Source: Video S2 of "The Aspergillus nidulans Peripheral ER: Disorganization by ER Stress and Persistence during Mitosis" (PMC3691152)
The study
The authors use live-cell epifluorescence microscopy to study how the ER is organised in A. nidulans, whose hyphae grow only by extension at their tips. They examine the ER in normal growth, under drug and stress treatments, and during nuclear division.

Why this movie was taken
It is part of the basic description of the ER, as a fast series over a short period. The cells express Sec63, a membrane protein of the ER translocon (the machinery that moves newly made proteins into the ER), tagged with GFP at its own gene. No drug treatment is mentioned for this movie. It is a single-plane stream acquisition at 2.5 frames per second (0.4 s apart), lasting about 29 s. There is one panel, which appears to be in inverted greyscale, so darker means more Sec63-GFP. The printed clock appears to read minutes:seconds. Several hyphae are in the field. No scale bar is given.

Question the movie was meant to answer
How is the Sec63-labelled ER arranged in the hyphae, and what, if anything, does it do over a time scale of seconds?

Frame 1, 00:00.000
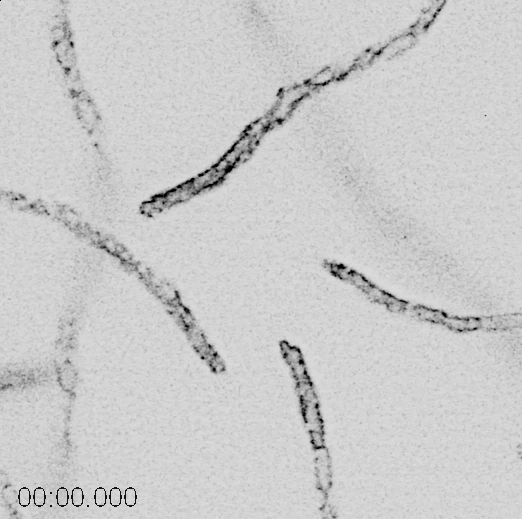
These are growing hyphae of *A. nidulans*, tubular cells that extend only at their tips. The ER supplies that growth: nascent secretory and membrane proteins enter it through the translocon, of which Sec63 is a part, then travel on toward the apex, where exocytosis adds membrane and wall-building enzymes. In fungi the ER typically includes the nuclear envelope, a peripheral network under the plasma membrane and strands linking the two. Sec63-GFP marks the membrane carrying translocation machinery, and the rapid series asks whether this network is a fixed scaffold or remodels within seconds.

At the start, the ER forms a continuous-looking network running lengthwise. Sec63 concentrates in beaded strands along both flanks of each hypha, as expected for cortical ER cut in optical section, with a finer mesh between them. Elongated, paler-centred loops farther back are probably nuclear envelopes, although vacuoles skirted by ER could look similar. In several hyphae Sec63 is denser in the stretch behind the tip than farther back, which would place protein-import capacity near the site of growth; hyphae leaving the focal plane could exaggerate this gradient. The ER reaches almost to the apex. One frame cannot tell whether the beads are sheets, tubule junctions or strands seen end-on, nor whether they move.

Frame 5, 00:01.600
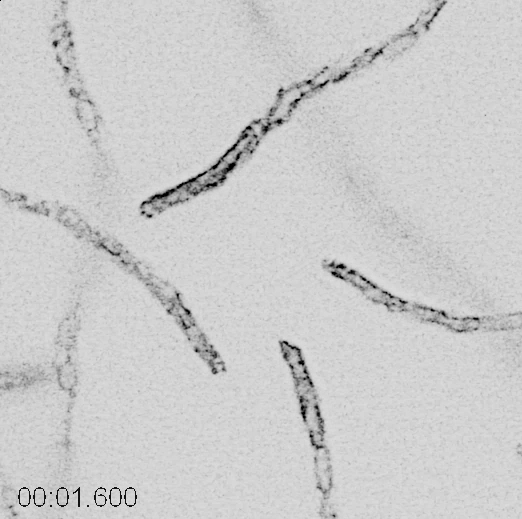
The ER is not a rigid scaffold: its fine mesh rearranges within a second or two, while its overall layout stays put. In the more weakly labelled hypha, the beads and cross-strands differ from one 0.4 s step to the next, partly from noise, but the pattern goes on drifting away from its starting form as the steps add up. Midway along it, a line of Sec63 beads already present at the start joins by 0.4–0.8 s into a more continuous strand, which is still there, somewhat shorter, at 1.6 s. The dense flank strand nearer its tip persists throughout, though its outline shifts, as do the cortical strands of neighbouring hyphae and the large loop in the hypha behind.

Tubules are probably sliding, bending and shifting their junctions; in other cells such motion is driven by cytoskeletal motors or by thermal fluctuation, and this movie cannot separate them. Strands crossing the single focal plane would also seem to appear or vanish, but the steady flanks argue against general focus drift. The tips do not visibly advance, as expected over so short a time, so growth does not explain this remodelling.

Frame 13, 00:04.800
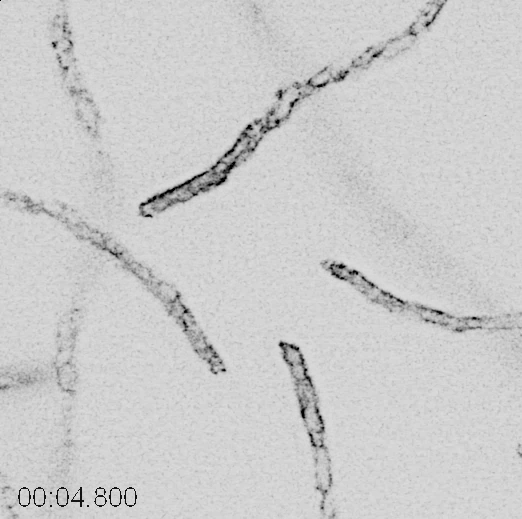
The ER keeps reshuffling its fine strands without moving as a whole, so the remodelling is continual and local. In the weakly labelled hypha, the midway Sec63 strand contracts over about 2–5 s into a short, bent, dense spot, while the finer strands on either side of it break into beads. The extended strand was therefore short-lived, but the site was not: it is still the densest point in that stretch at 4.8 s. A tubule may have folded up or drawn in toward a junction there. Farther back in the most strongly labelled hypha, the paired strands now look more like a chain of small loops, as if cross-links had shifted, though strands crossing the focal plane could give the same look.

The cortical strands along the flanks near the tips, and the long pale-centred loop in the lowest hypha, keep their positions. In yeasts, tether proteins pin cortical ER to the plasma membrane [PMC8923467]; similar anchoring probably steadies these flanks while the inner links move more freely. Sec63 remains dense behind the tips, so the rearrangement does not redistribute import capacity on this time scale.

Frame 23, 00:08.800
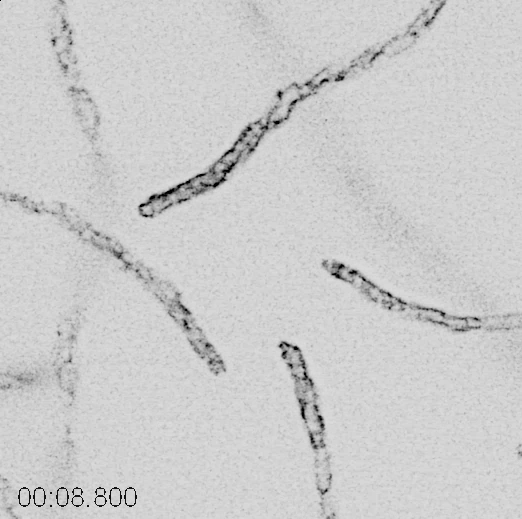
The remodelling also reaches the cortical ER just behind the growing tip. In the most strongly labelled hypha, the Sec63 beads at the apex join from about 5.5 s into a continuous hook running from one flank round the front. The hook stays open toward the rear on its far side at first; by 8.8 s a fainter strand across its back makes it look like a nearly closed loop. Behind it, the flank strands stay in place but become more broken and beaded, with more small openings in the mesh between them. This refines my earlier reading: the flanks are stable in position, not in fine structure, so any anchoring probably holds the network to the cortex while its tubules or sheet edges still shift.

The loop probably forms as short strands lengthen, slide and join their neighbours, although a strand entering the focal plane would look similar. The tip itself shows no clear advance, so this is rearrangement of existing ER rather than detectable growth. Sec63 remains enriched behind the tips, suggesting the regional bias outlasts the individual strands.

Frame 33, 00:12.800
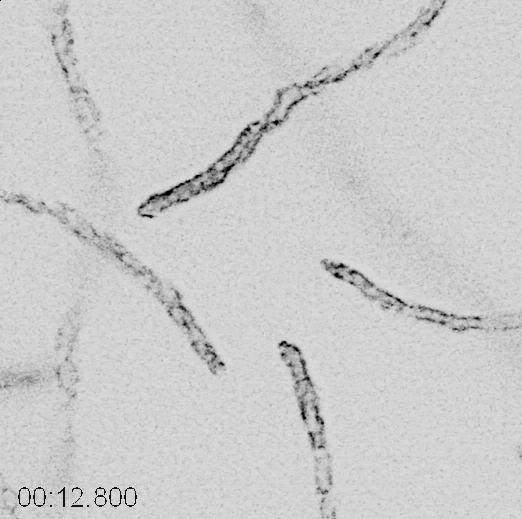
The apical ER loop proves transient, so the network just behind the tip keeps reworking its links instead of settling into a fixed cap. In the most strongly labelled hypha, the small Sec63 loop is still recognisable at about 10 s, but from 11 s its rear cross-strand is indistinct, leaving a hook open toward the rear. At 12.8 s the link round the front thins as well, so a short, dense, separate-looking strand remains along one side of the apex. Tubules probably detached, slid or left the focal plane; the flank strand beside the apex stays strong, so bleaching alone would not explain the change.

Not all the inner mesh turns over equally fast. Midway along the weakly labelled hypha, the dense Sec63 spot formed earlier persists throughout while finer strands around it shift, and creeps toward the tip by roughly a third of the hypha's width before becoming less prominent by 12.8 s. It may be a junction or a small sheet, which would be more stable than the tubules joining it. The tips barely move and Sec63 remains dense behind them, so local rewiring still leaves the regional bias intact.

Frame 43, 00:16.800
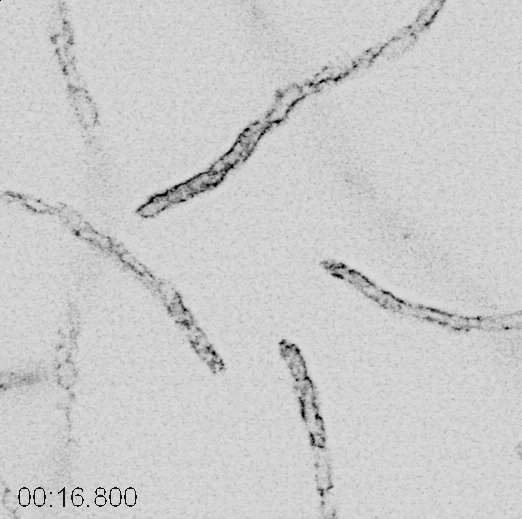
The apical ER rebuilds the kind of link it had just lost, so the network behind the tip opens and closes repeatedly. In the most strongly labelled hypha, the short, separate-looking Sec63 strand beside the apex persists until about 15.6 s; from 16 s it thins as the outline fills in, and by 16.8 s it is part of a nearly closed loop that is longer than the earlier one. A tubule probably slid or fused back across the gap, although a strand returning to the focal plane would look the same. The apical ER has also become more pointed, and its front lies ahead of where it began by up to about a fifth of the hypha's width. That could be slight tip extension or ER pushing farther into a tip that has not moved, since Sec63 does not mark the cell wall.

In the weakly labelled hypha, the irregular mesh midway along resolves into roughly parallel lengthwise strands, and a narrow loop becomes clearer farther back. This suggests tubules being drawn out or shifting sideways along the hypha's axis. By contrast, the small round Sec63 ring in the faint hypha nearby stays in place, as a nuclear envelope or ER around a vacuole might. Sec63 remains dense behind the tips.

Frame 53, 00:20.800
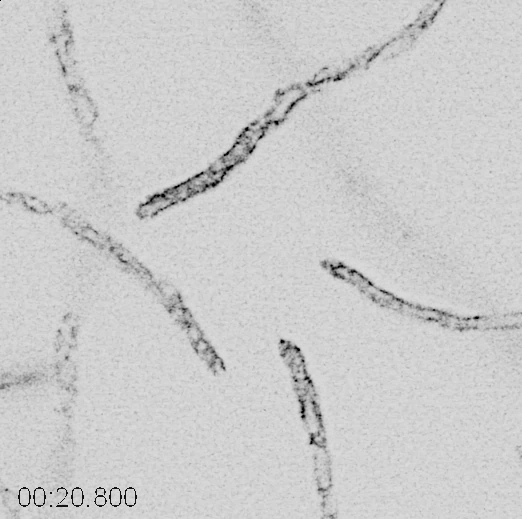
The ER keeps exchanging one short-lived arrangement for another over a layout that holds. In the weakly labelled hypha, the parallel lengthwise strands seen at 16.8 s turn wavy and beaded by 17.6 s, yet the strand on one side can still be followed, and two strands run side by side again by 20 s. The alignment therefore fluctuates without being lost. Farther back, the gap between two lengthwise Sec63 strands becomes clearer by 20–20.8 s, probably as its bordering tubules slide apart.

At the apex of the most strongly labelled hypha, the rebuilt loop stays nearly closed until about 18.8 s, opens beside the front at 19.2–19.6 s, closes at 20 s, and by 20.8 s is open again: two strong flank strands with only faint beads between them at the front. The front link may have slid or detached, though it could also have left the focal plane. Behind it, a small round opening becomes visible in the dense mesh from about 20 s.

The round ring in the faint hypha, which I called steady, is now indistinct. Nearby strands blur while others sharpen, so local focus or tilt may explain its loss, leaving its identity open. The dense stretches behind the tips and the pale-centred loop in the lowest hypha persist.

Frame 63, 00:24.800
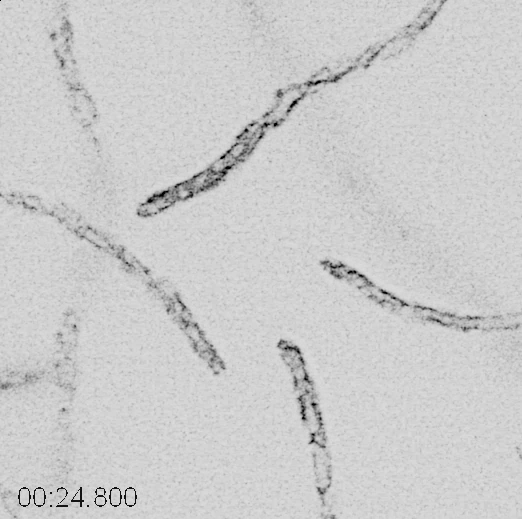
The ER again closes a gap at the apex while the wider network holds, so this link is repeatedly remade rather than permanently lost. In the most strongly labelled hypha, the faint beads at the front join the two apical flank strands into a nearly closed loop by about 24 s, still present at 24.8 s. Just behind it, the small round opening in the dense Sec63 mesh stays at the same site and becomes sharper. The apical change fits tubules sliding or fusing, or sheet edges shifting, though movement through the focal plane remains possible; the opening may instead mark an organelle that excludes the ER.

Midway along the weakly labelled hypha, a dense Sec63 patch near 22.8 s spreads into looser mesh by 24 s. Just behind it, two strands bordering a narrow lengthwise gap sharpen over the same interval, so this part of the network is becoming more ordered while its neighbour becomes less so.

The round ring in the faint hypha reappears at the same site for part of the interval, so its earlier loss was probably a matter of focus rather than disassembly. The long loop in the lowest hypha persists, as does the Sec63 enrichment behind the tips.

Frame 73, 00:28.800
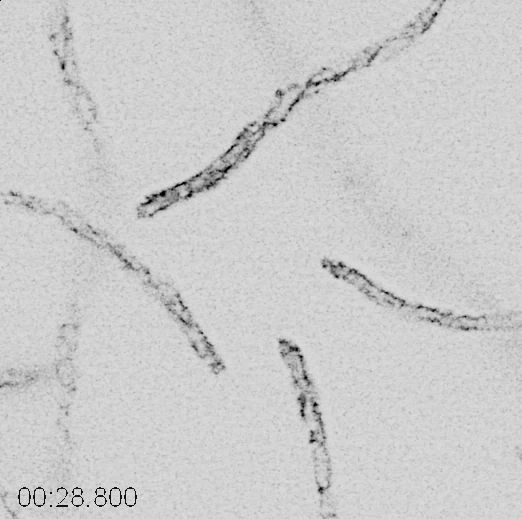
The ER ends the series as it began, with short-lived links rearranging inside a layout that holds. In the weakly labelled hypha, the paired strands around the narrow lengthwise opening become less even but can still be followed at 28.8 s, while from about 26 s the mesh just ahead of them gathers into a denser, single-looking strand, probably as tubules slide together. Neighbouring stretches of one network therefore rearrange differently at the same time.

At the apex of the most strongly labelled hypha, the loop is nearly closed at 25.6–26.4 s, but from about 27 s the front of its outline fades to a faint, granular patch ahead of the two flank strands. The front link may have come apart, or the apical ER may have moved slightly out of focus. The small round opening behind it remains at the same site, which suggests a longer-lived gap or an organelle excluding the ER.

The long loop in the lowest hypha and the Sec63-dense stretches behind the tips last throughout. So far, then, individual links change within seconds, while the regional bias of translocon-bearing membrane toward the growing end persists.

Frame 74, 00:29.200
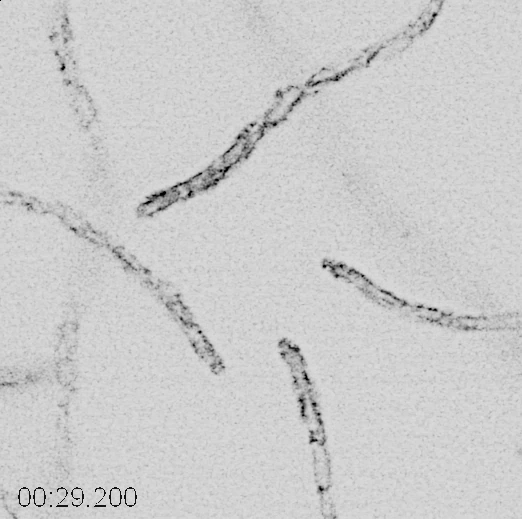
The ER shows no new behaviour in this last 0.4 s step: the network keeps its layout while its finest links differ slightly. In the weakly labelled hypha, the midway Sec63 beads are spaced differently and a small loop shows among them, but such differences are no larger than the usual frame-to-frame change, so they may be small tubule shifts, focus or noise.

At the apex of the most strongly labelled hypha, the front outline remains faint and granular, as it has been for about 2 s, though slightly more continuous than in the previous frame. The front link has therefore not been clearly rebuilt by the end. The small opening behind it stays at the same site, which fits a longer-lived gap or an organelle excluding the ER.

The flank strands, the long loop in the lowest hypha and the Sec63-dense stretches behind the tips are all retained.

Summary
In *A. nidulans* hyphae, the ER imports newly made secretory and membrane proteins through the translocon, which includes Sec63, and so supplies growth at the tip. Here Sec63-GFP marks a lengthwise network of strands along the flanks, joined by finer mesh and reaching almost to the apex. It is densest in the stretch behind several tips, throughout 0–29.2 s.

Within that layout, fine links change continually. In the weakly labelled hypha, a midway strand is continuous at 0.4–1.6 s, contracts to a dense spot by about 5 s and persists as such past 10 s; parallel strands are clear at 16.8 s, wavy by 17.6 s and paired again at 20 s. In the strongest hypha, apical beads join into a hook by about 5.5 s and a nearly closed loop by 8.8 s. The loop loses its rear link from about 11 s and its front link at 12.8 s, is nearly closed at 16.8 s, open at 20.8 s, closed by 24 s and faint at the front from about 27 s. Tubules probably slide, detach and fuse, though focus contributes to some changes. Flank positions and the lowest hypha's long loop persist. After 28 s, the fine pattern still correlates with its earlier form at about 0.5 in the three strongly labelled hyphae but 0.25 in the weakly labelled one. The front of the apical ER in the strongest hypha edges forward by roughly 0.1–0.2 of the hypha's width, about what tip growth in the paper's 30-minute movie would predict; other tips show no clear advance. Sec63-GFP fades by about a quarter, probably through bleaching.

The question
The Sec63-labelled ER is arranged as peripheral strands with a finer inner mesh and pale-centred loops, and is denser toward the tips. Over seconds it remodels locally while keeping its regional layout. The movie answers clearly for arrangement and persistence: compare 0, 16.8 and 29.2 s. It answers partly for dynamics: 0–5 s shows a strand contracting, and 5–27 s shows repeated changes at the apex. A single plane cannot separate true fusion or detachment from strands crossing focus, or tell sheets from tubules. Nor does it identify the loops as nuclear envelopes, show whether the cell wall at the tip advanced, or reveal what drives the motion.

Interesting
1. Sec63 density drops abruptly rather than gradually behind the dense stretch in the lowest hypha, at the front of its long loop, and also in the weakly labelled hypha; both steps stay in place throughout. They could mark where a nucleus or vacuole displaces mesh, or a distinct ER domain. In the paper's mitosis movie, the dense apical stretch of one hypha at first thins out near its leading nucleus, which makes a nuclear position plausible. Confidence: moderate for the steps, low for their cause. Test: z-stacks with nuclear and vacuolar markers, and a second ER marker.

2. A small Sec63 strand or loop juts from one flank of the strongest hypha, well behind the tip, and persists from 0 to 29.2 s. It might be ER anchored at a bend or entering an incipient branch. Confidence: low to moderate. Test: brightfield or a plasma-membrane marker, followed for an hour.

3. The apical loop opens and closes near the same site, while a small round opening just behind it lasts from about 20 s to the end. The first suggests a preferred junction, the second an organelle the ER wraps around. Confidence: low, because focus could mimic both. Test: fast volumetric imaging with apical and organelle markers, plus actin or microtubule inhibitors.

